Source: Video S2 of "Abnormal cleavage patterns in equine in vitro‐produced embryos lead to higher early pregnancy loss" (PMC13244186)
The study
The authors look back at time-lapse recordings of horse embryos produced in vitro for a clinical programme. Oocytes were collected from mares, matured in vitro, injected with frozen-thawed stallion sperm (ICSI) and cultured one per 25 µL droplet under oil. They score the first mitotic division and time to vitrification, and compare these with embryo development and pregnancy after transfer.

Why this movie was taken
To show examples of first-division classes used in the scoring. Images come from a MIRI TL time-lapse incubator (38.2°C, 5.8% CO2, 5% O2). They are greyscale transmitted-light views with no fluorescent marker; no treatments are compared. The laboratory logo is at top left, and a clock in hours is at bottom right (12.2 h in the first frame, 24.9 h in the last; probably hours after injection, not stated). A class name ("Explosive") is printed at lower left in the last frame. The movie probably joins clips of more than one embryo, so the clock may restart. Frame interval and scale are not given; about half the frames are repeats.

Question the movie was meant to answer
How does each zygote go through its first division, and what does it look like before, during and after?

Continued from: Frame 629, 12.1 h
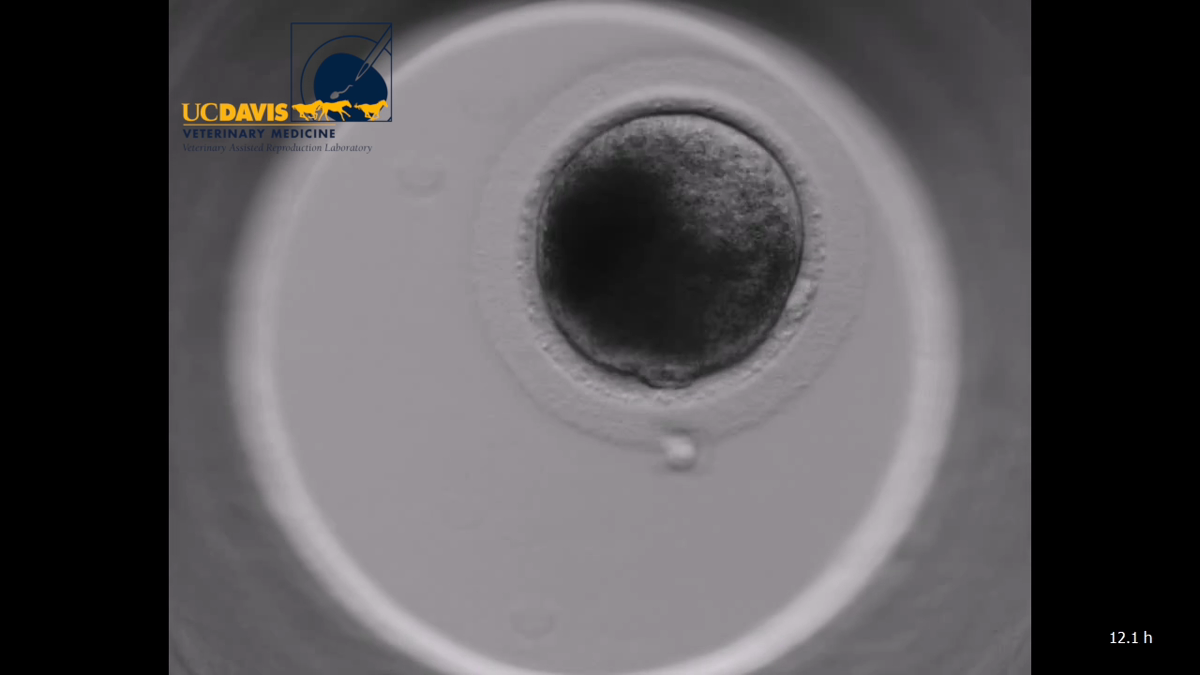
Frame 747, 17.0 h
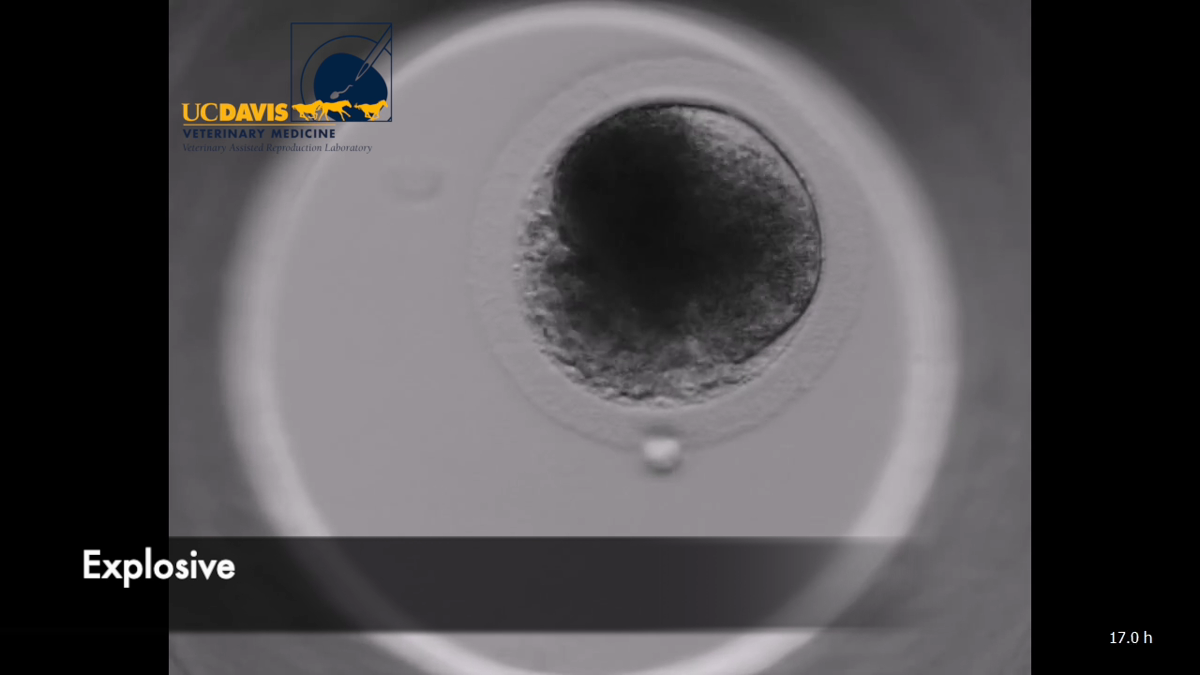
The zygote sheds a large mass of vesicles from its cortex, without yet dividing. The small bump seen earlier does not grow into this mass: its width changes little, but it stands out further from 12.9 h and by 13.5 h is a discrete rounded body with its own outline, left near the zona as the cell draws back. That favours a polar body, although a bleb that had already pinched off remains possible.

From about 13.2 h the cortex beside this body, on the lipid-rich side, ruffles and withdraws, and by 13.8 h irregular blebs spread along it. By 14.6 h they form a packed mass that then extends further beside the lipid-rich cytoplasm. The opposite cortex stays smooth, so this is probably local actomyosin contraction or weakened membrane-cortex attachment rather than general breakdown.

As in the first embryo, shedding occurs next to dense lipid, but here the lipid was sorted beforehand. By 16.2 to 17.0 h the mass looks finer and darker and its border with the cell blurs. The cell may be spreading back against it, or releasing more granular cytoplasm; overlap could also explain this. "Explosive" is the scoring class, undefined here, and no clear cleavage furrow or nucleus is visible.

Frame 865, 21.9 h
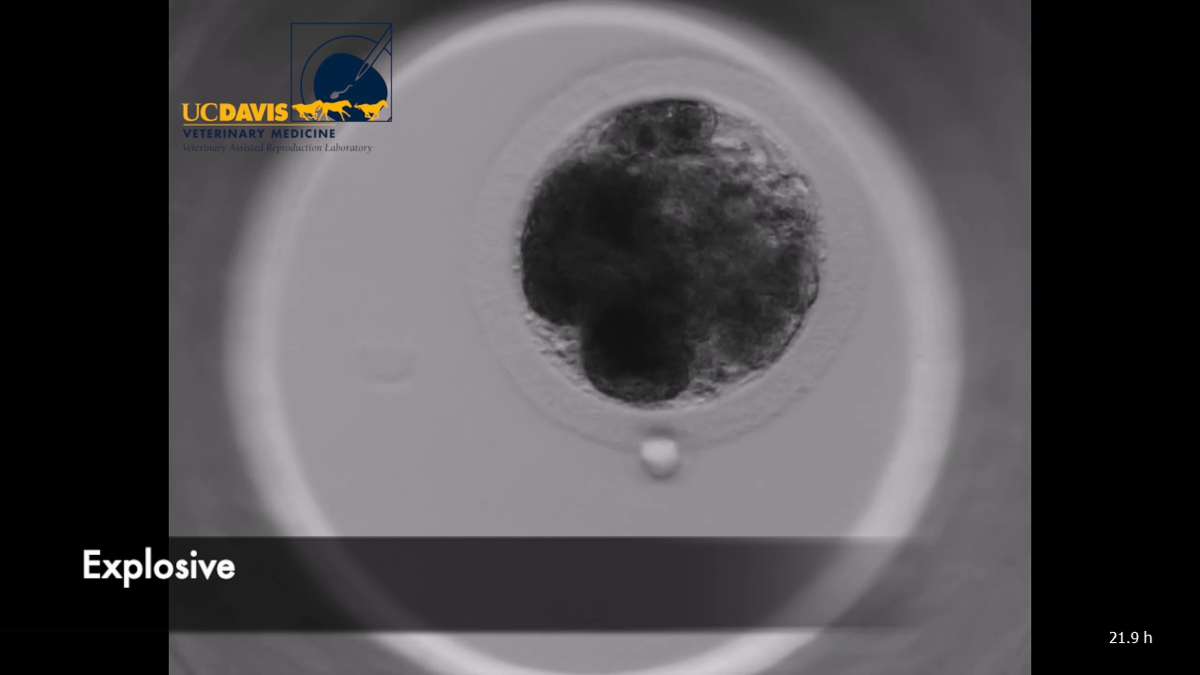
The zygote breaks up into several unequal parts almost at once, with no two-cell stage seen. First the main cytoplasm contracts: by 18.6 h dense lipid forms a broad band, and granular cytoplasm has drawn in from the formerly smooth cortex opposite the vesicles. Between 18.7 and 19.4 h that cortex breaks into folds and blebs, and the lipid splits into separate masses, some pushing into the vesicle-filled space. Activity confined to one side has therefore become cell-wide. Ruffling alone is not what sets this zygote apart, since the study's normal example also ruffles as it cleaves, although in cattle strong ruffling before division goes with fewer blastocysts (PMC10036495). What differs is the number of parts formed, which may reflect a multipolar spindle or disordered actomyosin contraction; neither is visible.

Sorting out the pieces is slower. By 21.9 h two dense lobes have rounded up with a clear notch between them, and a small lobe lies at the opposite edge. The lobes spread toward the zona, confining the earlier vesicles to the remaining gaps. The paler, granular region keeps ill-defined borders, so it may be several overlapping cells, fragments or incompletely divided cytoplasm. Lipid is shared very unevenly, and without visible nuclei true blastomeres cannot be counted.

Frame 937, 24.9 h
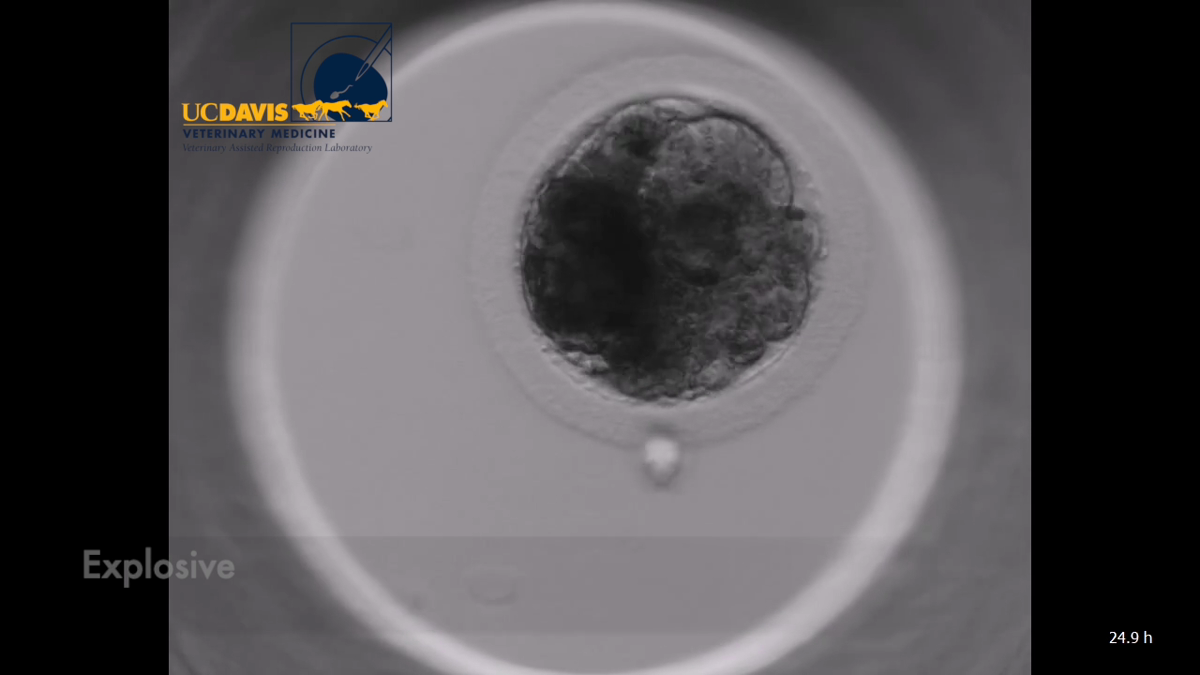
The embryo keeps remodelling after its break-up and reaches no stable set of cells by 24.9 h. The two dense lobes do not stay distinct: their notch grows shallow from about 22.9 h, and lipid thins out of the smaller one while staying dense along the side next to its neighbour. My earlier reading of these lobes as rounding up and separating now looks too firm. They may have been incompletely divided and flowed back together, as in the second zygote, or simply flattened and overlapped.

Meanwhile the paler region resolves only in part. From about 23.1 h smooth bulges form along its edge, including a rounded lobe marked off by a clear cleft, but that lobe's border blurs again by about 24.2 h. Between 23.9 and 24.9 h a different, larger lipid-poor lobe swells against the zona with a sharp, rounded border. Local pressure probably drives cytoplasm into areas of weaker cortex, although late cytokinesis could also expose such a lobe. Unlike the first two embryos, whose main lobes persisted, this one continues to change shape. No nuclei are visible, so whether the lobe is a blastomere or an anucleate fragment remains open.

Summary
Each lipid-rich horse zygote must separate its chromosomes on a spindle and cut its cytoplasm with a contractile cortex. Three zygotes did this differently, each in its own clip. The first shed vesicles from about 13.6 h while lipid gathered into a cap, had almost lost its pale central zone by 19.6 h, and furrowed from about 20.2 h, one cut leading and the smallest lobe separating last, by about 21.7 h. Three unequal main lobes persisted to 25.7 h. The second, already polarised at 11.5 h, pinched off a lipid-bearing lobe from about 15.6 h, reabsorbed it by 18.9 h, then formed about four unequal lobes by 21.4 h, which persisted to 24.1 h. The third, polarised at 12.1 h, blebbed heavily from about 13.2 h, broke up between 18.7 and 19.4 h, and was still changing shape at 24.9 h. Multipolar spindles or disordered actomyosin contraction may underlie these patterns, but neither spindles, actomyosin nor nuclei were visible.

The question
The movie answers this partly. It shows clearly how the cell surface behaves. Before division, all three zygotes sort their lipid and release some material, but so does the study's normal two-cell example, which also ruffles as it cleaves at about 16.6 h. What sets these three apart is the cut itself. The "Direct" zygote goes from one cell to three main lobes (20.2 to 22.1 h); the "Indirect" zygote constricts, reverses, then forms about four (15.6 to 21.4 h); the "Explosive" zygote fragments along its cortex (18.7 to 19.4 h). Afterwards, the first two keep their main lobes (25.7 and 24.1 h), whereas the third remains irregular (24.9 h). Without visible nuclei, the movie cannot separate blastomeres from fragments or show how chromosomes divided; in cattle, some cells from such multipolar divisions hold no nuclear DNA (PMC9528162). One example per class, with no later fate, cannot show how typical each pattern is or whether it affects development.

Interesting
1. The second zygote reabsorbs a deep constriction (18.0 to 18.9 h), then about 40 minutes later starts to divide into several lobes, with one pair of notches near the first waist. The cortex may have contracted before chromosomes separated, or cytokinesis may have failed and left extra spindle poles. The reversal is clear, and similar "reverse cleavage" is known in cattle (PMC10036495); its cause here is not. Live imaging of chromatin, microtubules and actin in research zygotes would distinguish these.

2. Lipid polarises before cleavage and is then shared unequally, with dense and pale lobes side by side at 21.4 h. Daughters might inherit different energy stores or organelles. Unequal lipid is fairly certain; any consequence is a guess. Lipid and mitochondrial dyes, followed by tests of single lobes, could examine it.

3. In the third zygote, local blebbing near the lipid precedes cell-wide break-up by about five hours. It is unlikely to be a warning sign by itself, because the first zygote and the normal example also shed vesicles and kept distinct cells. The amount shed could still matter, but confidence is low. Scoring shedding extent across many recordings, then gently perturbing myosin, would test this.

